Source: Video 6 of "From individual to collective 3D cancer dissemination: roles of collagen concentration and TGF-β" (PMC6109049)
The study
The authors embed H1299 cells, a human metastatic non-small cell lung cancer line, in collagen I gels (2.5, 4 or 6 mg/mL) inside microfluidic devices. They vary the collagen concentration and the presence of TGF-β, and measure cell movement and the shape and movement of multicellular clusters.

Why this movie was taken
It belongs to the part on cell clusters in dense collagen. It is a single-panel, grey-scale, transmitted-light time-lapse (bright-field or phase contrast) with no fluorescent marker. A multicellular cluster lies in the upper half of the frame. The caption gives no condition; from the text it is probably a TGF-β-treated culture (10 ng/mL, about 7 days) in 4 mg/mL collagen, but this is not certain. There are 73 frames. The methods give one image every 20 min for 24 h for single cells, and cluster movies also lasted 24 h, so the same timing is likely but not stated for this file. No clock or scale bar is visible in the frames supplied.

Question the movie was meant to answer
Do the shape, edge and position of a cell cluster in dense collagen change over time, and if so, how?

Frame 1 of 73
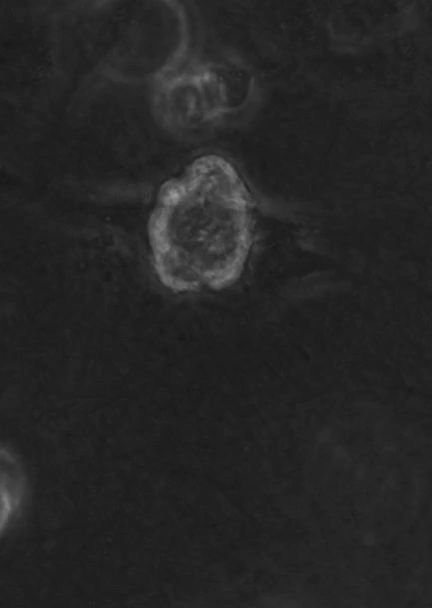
H1299 lung cancer cells have built a compact multicellular cluster inside a collagen I gel, probably by repeated division of one or a few founders held in place by the matrix. Each cell can pull on fibres through integrins and actomyosin, while contacts with neighbours hold the group together. Fibrils in dense collagen leave pores much smaller than a nucleus, so cells must squeeze, push the gel aside or cut it with proteases such as MT1-MMP. TGF-β, if present here, typically loosens cell-cell adhesion and raises contractility and protease output. The movie tests whether such a confined group stays put or reshapes, invades and moves.

At the start the cluster is cohesive and slightly elongated, with a lobed but sharply bounded edge. Shallow notches probably mark borders between peripheral cells, and no cell has clearly broken out into the gel. A bright rim surrounds a darker, granular interior; this could be a shell of cells around a looser core or lumen, though phase optics also brighten edges. Faint bands run outward from both flanks, perhaps collagen aligned by traction or out-of-focus protrusions. Other blurred clusters or cells lie at different depths, so the gel is populated in 3D. One frame cannot show motion.

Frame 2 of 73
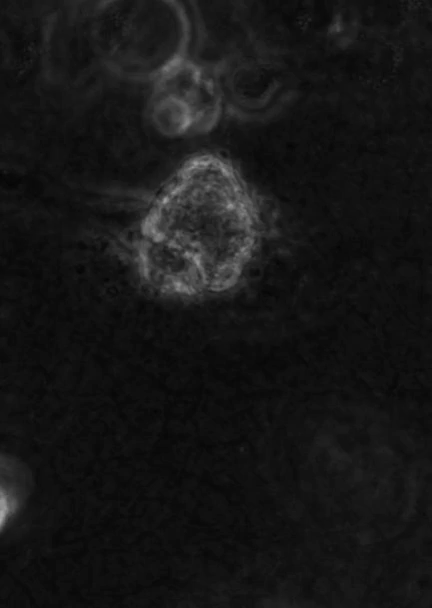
The cluster stays anchored in its collagen pocket but broadens by about a fifth in what may be only 20 minutes, while its top and base barely move, so there is no sign that it has migrated. The whole field also darkens and sharpens, but this is probably a change in recording level, because a large ring-shaped body above keeps its size and place. Cells shifting within the cluster probably cause much of the broadening, although a small focus change could add to it.

The image now resolves a rounded compartment at the lower left, bounded by a curved border that ends near the basal notch seen earlier. It is probably a cell or small group of cells pressed against the rest, which supports reading the notches as cell borders. Fine strands at the left flank could be thin protrusions or collagen under traction; no cell has detached. In the neighbouring group above, a rounded body that overlapped its right side now lies beside it, probably a cell moving off. Granular texture now fills more of the interior, weakening my earlier lumen suggestion.

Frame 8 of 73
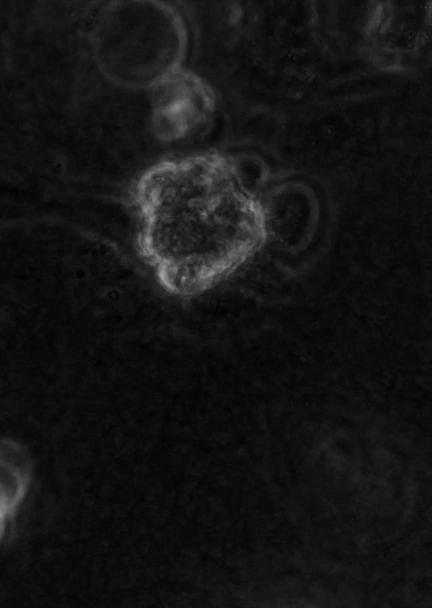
The cluster is reshaping itself while staying in place: its cells shift and bulge against each other about as fast as the sampling, probably every 20 minutes. The basal lobe pushes out, a cleft deepens beside it, then the outline rounds up before becoming lobed again and finally angular, with a corner on the right flank. Internal borders appear and vanish as well. Actomyosin contraction and cell rearrangement probably drive this inside a pocket the cells have already made. Rotation is possible, but no feature can be tracked around the cluster. The large ring above and small marks in the gel stay fairly steady, so refocusing cannot explain most of this.

The strands on the left flank are paired and at one point enclose a granular, spindle-shaped interior, so at least one is probably an elongated cell at another depth. Thin rounded outlines newly appear against the right; the larger encloses a granular interior nearly half as wide as the cluster, which suits a separate cell out of focus better than a bleb. No cell clearly detaches, and net displacement is slight.

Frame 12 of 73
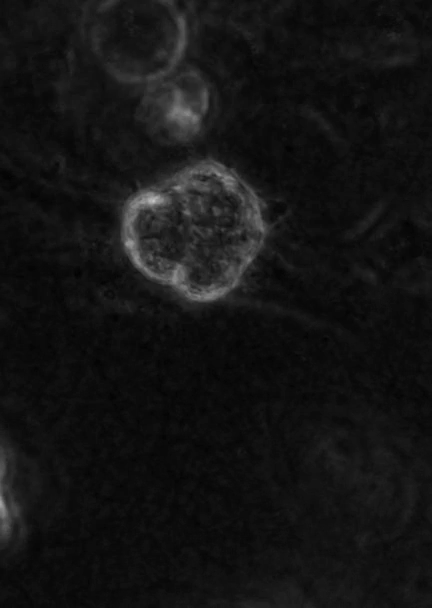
The cluster keeps cycling between a lobed and a rounded form as its cells pull and push against one another without leaving their collagen pocket. It smooths into an almost unbroken outline, then indents at the left flank and top, and ends with a broad left lobe set off by a deep basal cleft. The left side has swelled outward while the right corner and base hold position, so this is reshaping more than travel. Fluctuating actomyosin tension at cell borders could explain it. A partial clockwise turn is possible, as the lower-left lobe seems to swing up the left flank and the interior grain matches best after a turn of roughly 10–20° per step, but that match is barely better than chance.

The rounded outline on the right does not simply vanish: it stretches into paired borders around a granular body, which moves outward into the gel by most of a cluster diameter. This is probably a single cell migrating at another depth, as it stays out of focus; whether it came from the cluster cannot be told. A small loop and a fine spike remain at the right corner, probably thin protrusions. No cell visibly breaks from the in-focus rim.

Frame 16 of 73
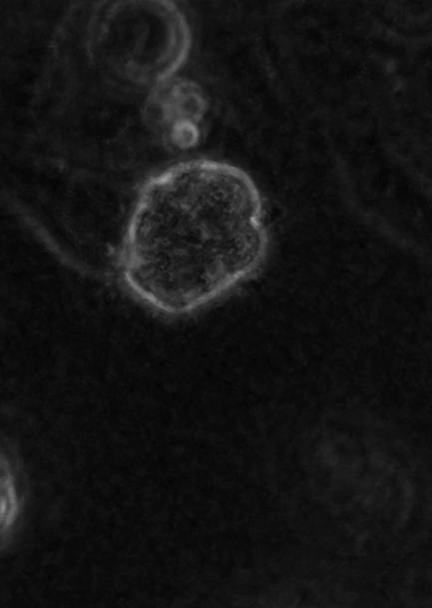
The cluster keeps reshaping in its pocket, and rotation as a body is not supported. The basal cleft first shifts slightly toward the left flank, a clockwise step, and the outline rounds up; a notch then appears on the opposite side of the base. In the last step notches lie at the right flank, lower left and upper left, which would need a counterclockwise turn if they were the same clefts, yet the interior grain matches no turn in that step. A small loop at the right flank also keeps its place throughout. Clefts closing and reopening, with cells sliding past one another, fit better.

The cluster ends broader, with a pointed base reaching slightly farther into the gel, but its centre barely moves. Fine spikes come and go at the edge, and a small fuzzy tuft marks the left notch, probably short-lived protrusions. A curved band now approaches there, perhaps a collagen bundle or an elongated cell at another depth. A small rounded body newly appears beside the neighbouring group above, possibly a rounded cell or large bleb. No cell is seen leaving the main cluster.

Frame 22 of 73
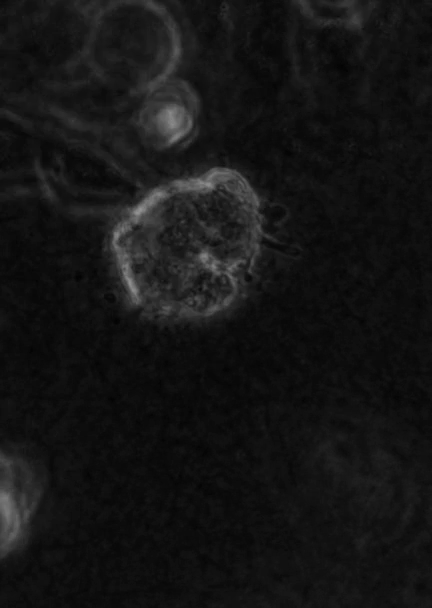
The cluster now contracts across a waist and then relaxes, still without leaving its pocket. It lengthens obliquely as opposite flanks draw in, most clearly midway through the interval, then broadens again. A bright internal border now runs inward from the lower right cleft, setting off a basal lobe, and the basal rim is less distinct. Actomyosin tension along cell borders probably drives this pinching, though cells crossing the focal plane could add to it. The left and lower right indentations mostly hold their places, so this interval gives no sign of rotation either.

The flanks become more active. A fuzzy tuft spreads from the left notch and then pulls in, while small loops persist at the right and a straight strand lengthens beside them. These are probably blebs and thin protrusions testing the gel, some longer-lived than I suggested. The bands beyond the left flank keep rearranging, and several now enclose dark granular bodies, so they are probably elongated or rounded cells moving at another depth. The small rounded body above merges into its neighbour's outline, favouring a bleb or reattached cell. No cell visibly leaves.

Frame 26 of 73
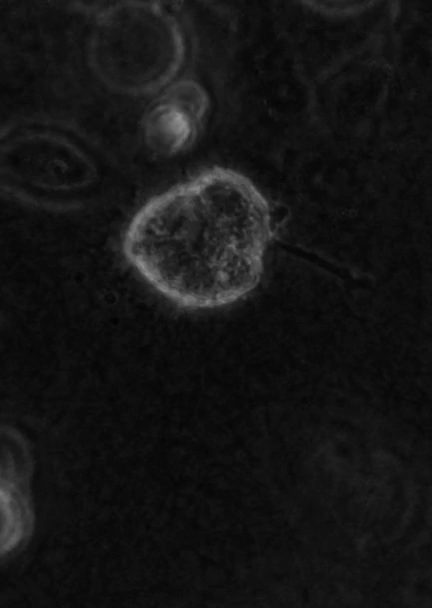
One of the right-hand strands now behaves like a growing protrusion. It lengthens in every frame from the same corner of the cluster, more than doubling, and ends with a slightly widened tip. Such steady advance favours a living extension threading through the collagen over a passively pulled fibre, though a narrow track opened in the gel remains possible. Nothing here shows its skeleton: in gastric and pancreatic carcinoma cells given TGF-β, long protrusions in collagen were supported mainly by microtubules, with actin helping them extend (PMC3534040). No cell body has followed it out.

Meanwhile the cluster pinches at its top and left flank, where a fuzzy tuft spreads briefly. It then closes both clefts and tightens into a smooth, smaller outline, probably as cortical tension rises. Its left edge and base withdraw while its right edge advances slightly, a small shift toward the strand. The strand could be pulling, but uneven rounding would look similar.

Beyond the left flank, the bands resolve into a single spindle-shaped cell with a granular interior, whose near tip abruptly draws back in the last step.

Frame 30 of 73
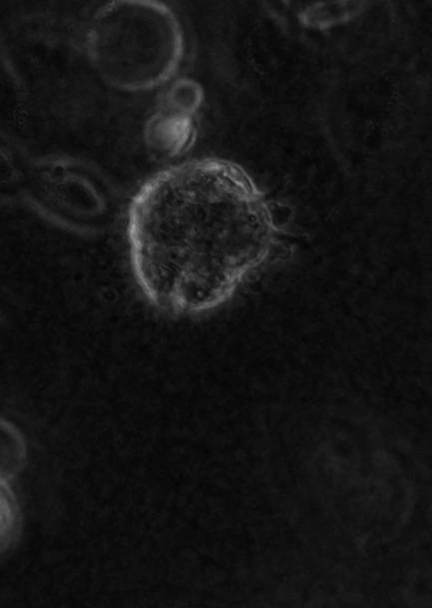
The cluster now withdraws the long protrusion it had sent into the collagen, and no cell follows it out. The strand holds its length for one frame, then shortens and fades to a stub flanked by small loops, probably blebs or short protrusions. This favours a retractable cell extension probing the gel over a lasting track, though part of the strand may have left focus. The cluster's right edge has hardly advanced, so last interval's small shift does not become travel along it.

The cluster's smooth rounding is also temporary. A basal cleft opens and deepens opposite an upper-left notch, making another waist, before the upper notch closes and the base stays lobed. Uneven actomyosin tension and cells sliding past one another remain the likely causes.

Beyond the left flank, the spindle-shaped cell rounds up around two granular clumps; one frame later two smaller rounded outlines lie either side of its former centre with a bright border between them, then part and elongate. Rounding, splitting and respreading within about an hour strongly suggest mitosis, although a second cell entering focus could look similar.

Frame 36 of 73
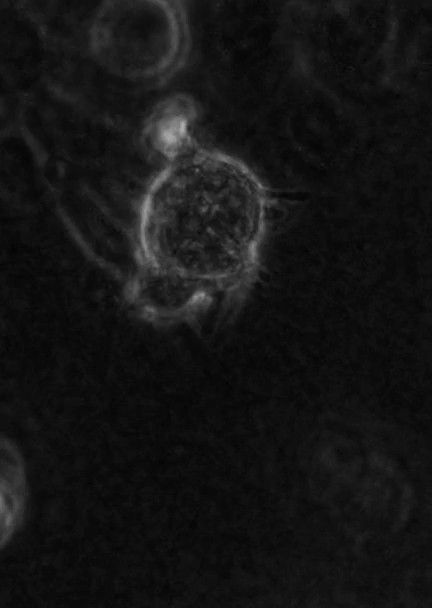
The cluster's clearest change so far is a basal compartment that sets itself apart in the last step. The cluster first bulges to the right and indents at its upper right, rounds up, then narrows and lengthens from top to base, probably as its flanks contract. An internal border then closes beneath a rounded main body, leaving an irregular lobe of one or more cells below it, still attached. Straight spikes appear at the right shoulder and around the base, suggesting renewed probing of the gel.

The elongated body beyond the left flank, probably one daughter of the division just seen, meets the cluster midway, and its contact then slides down to the base, ending at the new lobe. It may be a cell joining the cluster, or one dragged along as the cluster's edge turns counterclockwise; overlap at another depth is also possible. Its long paired borders look like the edges of one stretched cell. The cluster's top also reaches the bright neighbour above, but contact in depth is unproven.

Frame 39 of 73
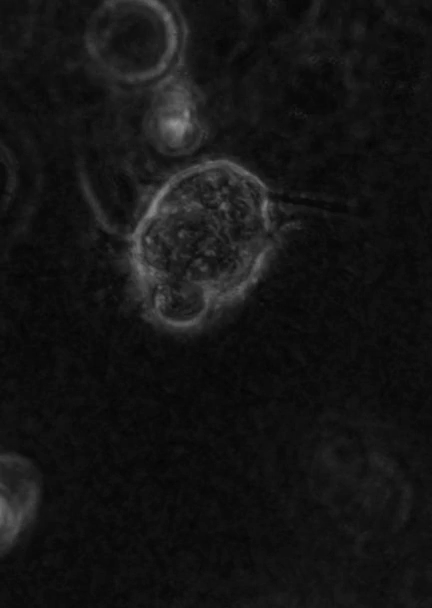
The cluster draws its basal lobe back into a shared outline instead of releasing it. The lobe flattens into a crescent beneath the main body, then in the last step the internal border opens and the upper cells bulge down around a small rounded compartment. This is probably one cell rounding up as the tissue around it relaxes and neighbours slide past, though a large bleb or a different optical section could look similar. It weakens any reading of the lobe as a first step toward escape.

At the right shoulder, a strand lengthens outward to more than double its starting extent, so the cluster probes the collagen again near the earlier protrusion's site, perhaps along the same track. A second strand appears below it but soon gives way to a short tuft.

The elongated body shortens, and its contact moves back up the left flank, arguing against steady counterclockwise dragging. A gap now separates the bright neighbour from the cluster's top, so any contact there was not lasting. Net displacement remains slight.

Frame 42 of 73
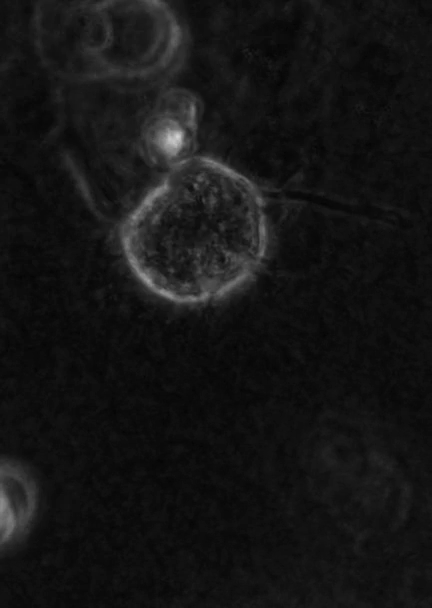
The cluster reabsorbs its basal compartment and tightens into a nearly round body. The compartment's border is gone within one frame, then the base draws in while the top and flanks barely shift, so most of the change is compaction, probably from rising cortical tension as the basal cell or bleb is taken back among its neighbours. By the end a notch opens at the upper left, so the smooth phase is again brief.

The right-hand strand lengthens, nearly vanishes except for a distal trace, then reappears along much the same line, reaching still farther. Full retraction and regrowth between samples is unlikely; a lasting protrusion or collagen track leaving and re-entering focus fits better. My earlier account of the first strand's withdrawal is therefore less secure. No cell body follows it.

The bright neighbour closes the gap and now abuts the cluster's top, resolving into a rounded body with a second outline behind. Adhesion is unproven, since they may lie at different depths.

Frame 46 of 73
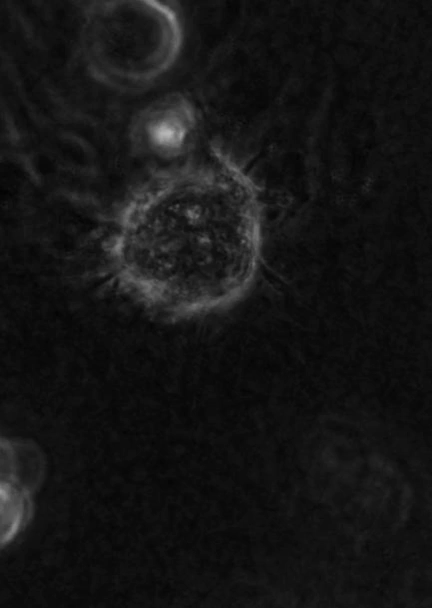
The cluster changes how it meets the collagen: its smooth, tight edge gives way to a ragged one bristling with short protrusions. The left flank first draws to a point and a border folds in at the lower right. The rim then opens on the left and frays around the base, before partly re-forming as a thicker, fuzzy band with fine spikes on both flanks and a tapered projection at the upper right. Peripheral cells are probably lowering cortical tension and extending actin-rich protrusions, though a tilted or shifted optical section could exaggerate the fraying.

The long right-hand strand shortens at every step, its blunt tip retreating until only small loops remain. This stepwise withdrawal favours a retracting cell protrusion, against the lasting strand I preferred last time.

The elongated body loses its apparent contact with the left flank, and a gap reopens to the bright neighbour, so neither contact was lasting. The base reaches slightly farther into the gel, but no cell visibly escapes and the cluster keeps its place.

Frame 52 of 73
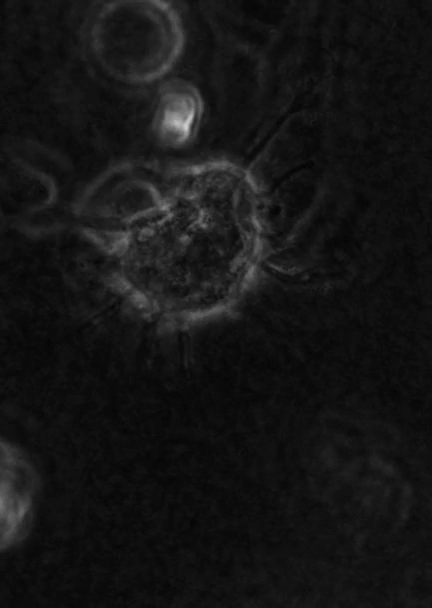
The cluster's upper-left flank changes from a taut edge to an indented one, and another cell or small group now appears to occupy the dent. The cluster first stretches obliquely and its upper-left rim straightens, probably under actomyosin tension. It then buckles inward, while the neighbouring body beyond it goes from a rounded outline to elongated lobes that reach the dent. By the end a domed compartment sits there, its outer edge almost continuous with the cluster's top. This could be a cell joining the cluster or pressing into it, but overlap at another depth remains possible, and earlier contacts there did not last.

At the upper right, a straight protrusion lengthens stepwise to nearly a cluster diameter, then looks shorter and fainter in the last frame. A curved strand persists on the lower right, and straight spikes mark the base again, so the cluster is probing the collagen from several sites at once. No cell body follows these strands, and the cluster as a whole barely moves. The ragged edge I noted last time was temporary, as much of the rim became smooth again.

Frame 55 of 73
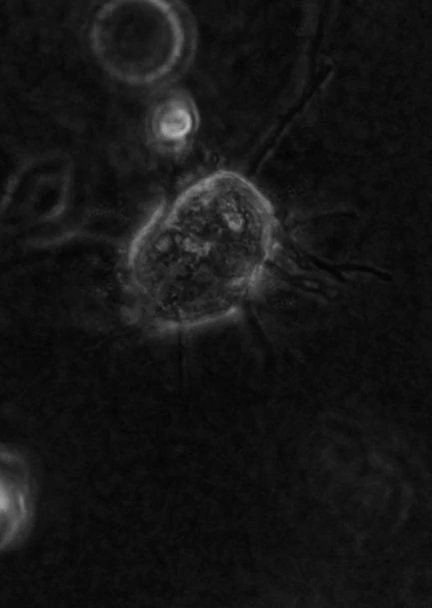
The cluster relaxes out of its dent and rounds into a smooth, tilted oval, while the cell or small group beside it moves away rather than joining. The dent first deepens as the neighbour's rounded outline overlaps the cluster's edge. One frame later the rim closes into a thick, continuous band and the neighbour turns angular; by the end it is diamond-shaped, with a clear gap. This weakens the joining reading: it probably pressed against the cluster or passed at another depth. Restored cortical tension could close the dent, though only a small overlapping notch remains to show where cells may be resealing.

The upper-right strand reaches farther, bends and leaves the field, then fades and reappears along the same line. Its earlier shortening was therefore probably partly loss of focus; a long protrusion in a collagen track fits. Strands also fan from the right flank, the longest approaching a cluster diameter, and one basal spike keeps its place throughout. The right edge advances slightly, but no cell body follows the strands.

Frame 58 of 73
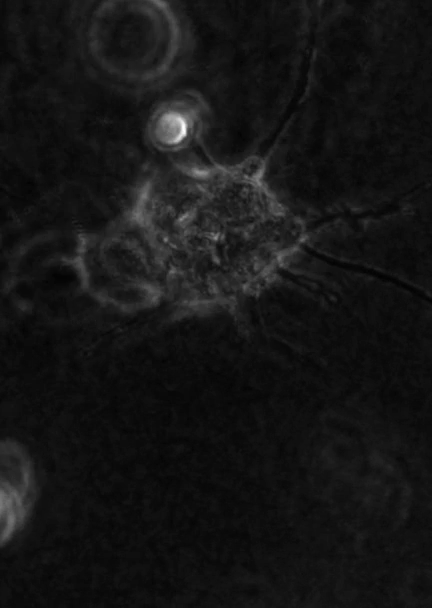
The cluster switches from a taut, rounded edge to a spread, angular one, and its right side now advances along its protrusions. The smooth rim breaks up first at the top and right. The right flank is then drawn into a corner about a fifth of a cluster width farther out, mostly in the first two steps. Two strands anchored there extend to the field's edge, one lengthening in every frame, while the shorter looped strand below holds its length. Protrusions gripping collagen and pulling on the peripheral cells would explain this, although neither grip nor force is measured here and a shifted optical section could exaggerate the ragged rim. No cell body breaks away.

A new strand links the cluster's top toward the bright neighbour, and a small bleb-like body appears beside the upper-right strand. The basal spike fades.

On the left, an elongated neighbour returns and swells into a rounded compartment against the lower flank, with a second rounded body just beyond it and a bright border between the two. Its inner ring may be a nucleus; whether it adheres or lies at another depth remains open.

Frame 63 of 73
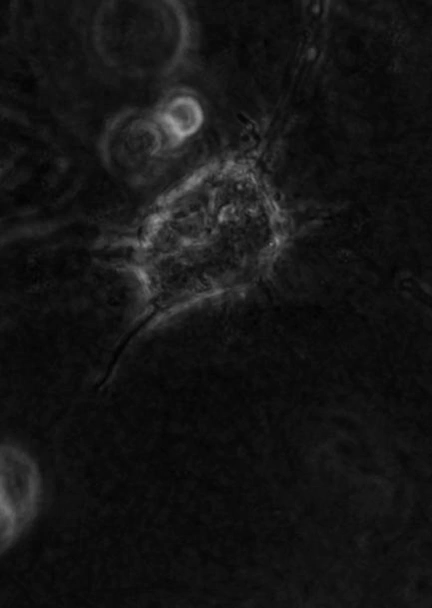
The cluster gives up the advance along its right side and redraws itself along an oblique axis. It keeps its right corner for about three frames, then pulls it back as the flank blunts. The upper of the two right-hand strands shortens at nearly every step, while the lower loses its base first and leaves only a distal trace. Cells are probably releasing their grip there and retracting, although loss of focus could hide part of the lower strand.

A domed compartment bordered inside the upper-left edge appears midway and is gone by the end, so one cell may have bulged briefly or crossed the section. The cluster then tightens into a smaller, tapered body, its lower-left corner running into a newly distinct, lengthening strand. This fits contraction between anchored ends. The upper-right strand fades to paired edges enclosing bright beads, perhaps a collagen track holding remnants of a protrusion.

The lower-left neighbour blurs out, and a rounded body then climbs along the cluster's left flank over three frames until it lies beside the bright neighbour. It is probably a single cell travelling through the gel just outside the cluster, perhaps the same one. No cell visibly leaves the cluster.

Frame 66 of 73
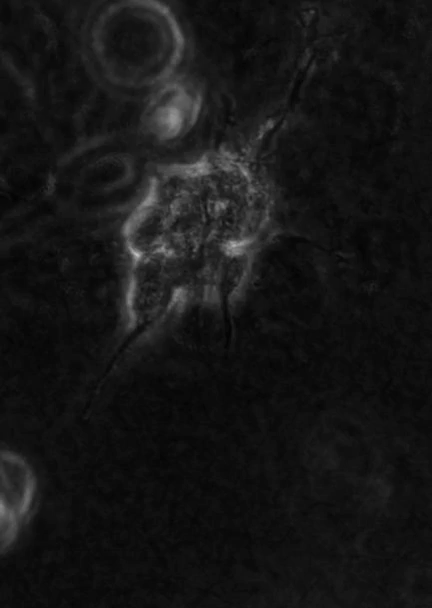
The cluster changes from a tapered body into one pulling on several collagen anchors, and its cells begin to follow one strand outward. The base arches inward between two corners in the first step. The lower-left corner becomes a granular leg that extends modestly along its strand, whose tip also advances before stalling. This is the clearest sign yet of cell bodies entering a path opened by a protrusion, though the leg stays attached. A second leg then forms at the lower right, ending in a new basal strand. Contraction between adhesive corners would draw the free edge inward like this.

The left-flank strand sharpens, then disappears as that side blunts. The upper-right strand darkens again along its old line, supporting reuse of a collagen track, although focus may contribute. Bright borders finally cut inward from both flanks above the legs, suggesting a separate basal group of cells or overlapping layers.

The rounded neighbour elongates and shifts toward a fresh upper-left notch; contact is unproven.

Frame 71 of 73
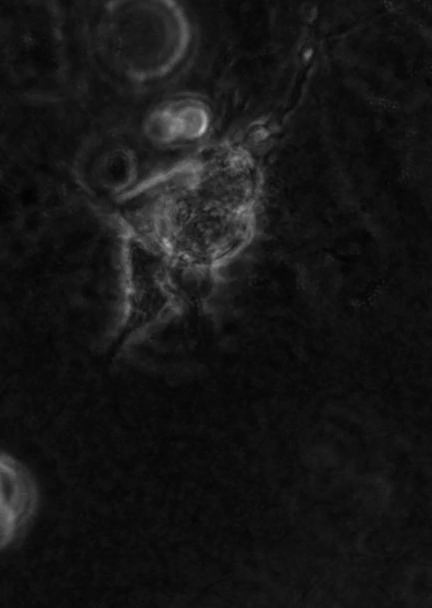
The cluster splits its behaviour: most of its mass tightens into a rounded body, while the lower-left leg stays stretched behind as a thin-walled triangular compartment. The lower-right leg is absorbed within about two frames, the base then withdraws upward, and only narrow borders join the remaining leg to the main body. Contraction against one lasting anchor would produce this. The leg does not advance and its strand shortens, mostly in the last step, so my earlier reading of cells following that path outward looks less secure.

A round compartment appears on the left flank for one frame; curved borders later enclose another inside the body, probably cells shifting or crossing focus. The upper-left edge stretches into an arm cupping the neighbour, which becomes rounder; contact is unproven. The right-hand strand fades, while the upper-right track persists and a small bleb-like body swells at its base.

The bright neighbour elongates into two adjoining lobes, consistent with division or two overlapping cells. No cell visibly detaches from the cluster.

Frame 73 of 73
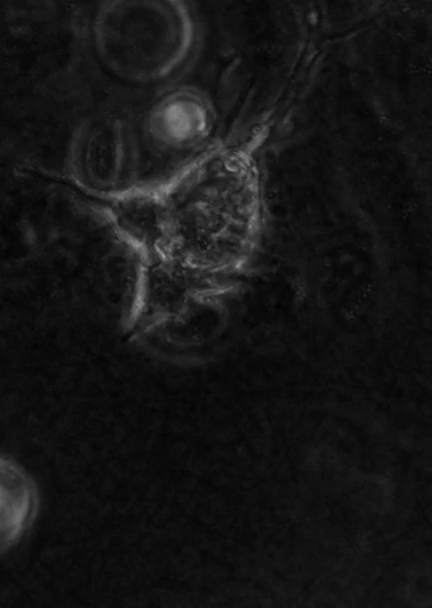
The cluster ends the movie pulled between several collagen anchors, with its invasive effort moved from the lower-left leg to the upper-left arm. The arm's two thick borders converge into a tapered, granular compartment, and a strand at its tip lengthens over both steps. Another strand lower on the left flank lasts only one frame. Peripheral cells are probably extending protrusions along fibres while actomyosin tension draws in the edges between them, though neither fibres nor myosin are seen here. The older leg shortens slightly but stays attached.

At the upper right, the cluster's edge tapers into the old track, and the small bleb-like body is drawn into a narrow extension, supporting reuse of that path. Curved outlines beneath the base could be a peripheral cell or one at another depth.

The bright neighbour's two lobes merge into one rounded outline, so the division I suggested now looks less likely than overlap or refocusing.

Across the movie, the cluster's edge reshapes repeatedly, but its main body ends within about a tenth of its diameter of where it began. Single cells move past it at other depths, yet none is seen to break from its in-focus rim.

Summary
H1299 cells in a collagen gel hold together as a cluster while their contractile cortex, mutual adhesion and grip on fibres probably compete to set its shape. Times assume 20 min per frame. The compact, lobed cluster (frame 1, 0 h) bulged, pinched and rounded up repeatedly during the first 8 h, with clefts and internal borders shifting. Short loops and tufts at the edge gave way to a longer right-hand strand by frame 26 (about 8 h), which later withdrew. A basal compartment appeared around frames 36–39 (12–13 h) and was reabsorbed. From frame 46 (15 h) the edge alternated between smooth and ragged. Several long strands radiated by frame 58 (19 h), when the right flank advanced, then retreated. From frame 66 (about 22 h) tapered legs and arms formed, with edges drawn inward between them, as expected for contraction between anchors. At frame 73 (24 h) the cluster was angular but still attached to its extensions. No cell was seen to break from its in-focus rim. Around it, out-of-focus single cells moved through the gel: one travelled away from the right flank (8–13), one probably divided on the left (26–30), and one climbed the left flank (61–63).

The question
Shape and edge clearly change; position changes little. The cluster goes from compact and lobed (1) through smooth, rounded forms (27, 42) to a spiky, angular one (58) and finally a tapered body with arms (73). Its edge alternates between smooth and protrusive, with the longest, most numerous strands late. Its visible footprint grows by about a third between frames 4–9 and 36–48, from division, flattening or a wider section. The main body shifts back and forth by up to about a fifth of its diameter and ends about a tenth from its start, without sustained travel or clear rotation. The movie therefore answers the question partly: clearly for outline remodelling, less securely for net movement, because focus shifts and overlapping neighbours blur the boundary and depth is unseen. It cannot show whether collagen density or TGF-β causes this. Two other cluster movies of the paper look different, one staying rounded and one extending thick multicellular branches, but their conditions are not known here.

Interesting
1. The cluster repeatedly uses the upper-right line: a strand fades and returns there (52–66), and a bleb-like body is drawn into it at the end (73). Cells may leave lasting collagen tracks that guide later protrusions. Moderate confidence, since focus could mimic reuse. Test: collagen reflection imaging with membrane-labelled cells, with and without an MMP inhibitor.

2. Smooth rounding alternates with protrusion (42–46, 55–58). The cluster may switch between high cortical tension and adhesive spreading. Confident in the shape change, unsure of the cause. The long strands need not be actin structures: in other carcinoma cells given TGF-β, long protrusions in collagen were supported mainly by microtubules and hardly affected by MMP inhibition (PMC3534040). Test: live myosin, F-actin and tubulin reporters, traction mapping, and ROCK, Arp2/3 or microtubule inhibition.

3. Clefts and compartments move or vanish without cells leaving (12–16, 36–42), and granular legs form late without detaching (66–73), while single cells nearby move freely. Cells may exchange places inside the cluster, with cohesion limiting escape. Low to moderate confidence, since optical sectioning could explain some events and the origin of the nearby cells is unknown. Test: mosaic nuclear labels tracked in 3D, with E- or N-cadherin perturbation.

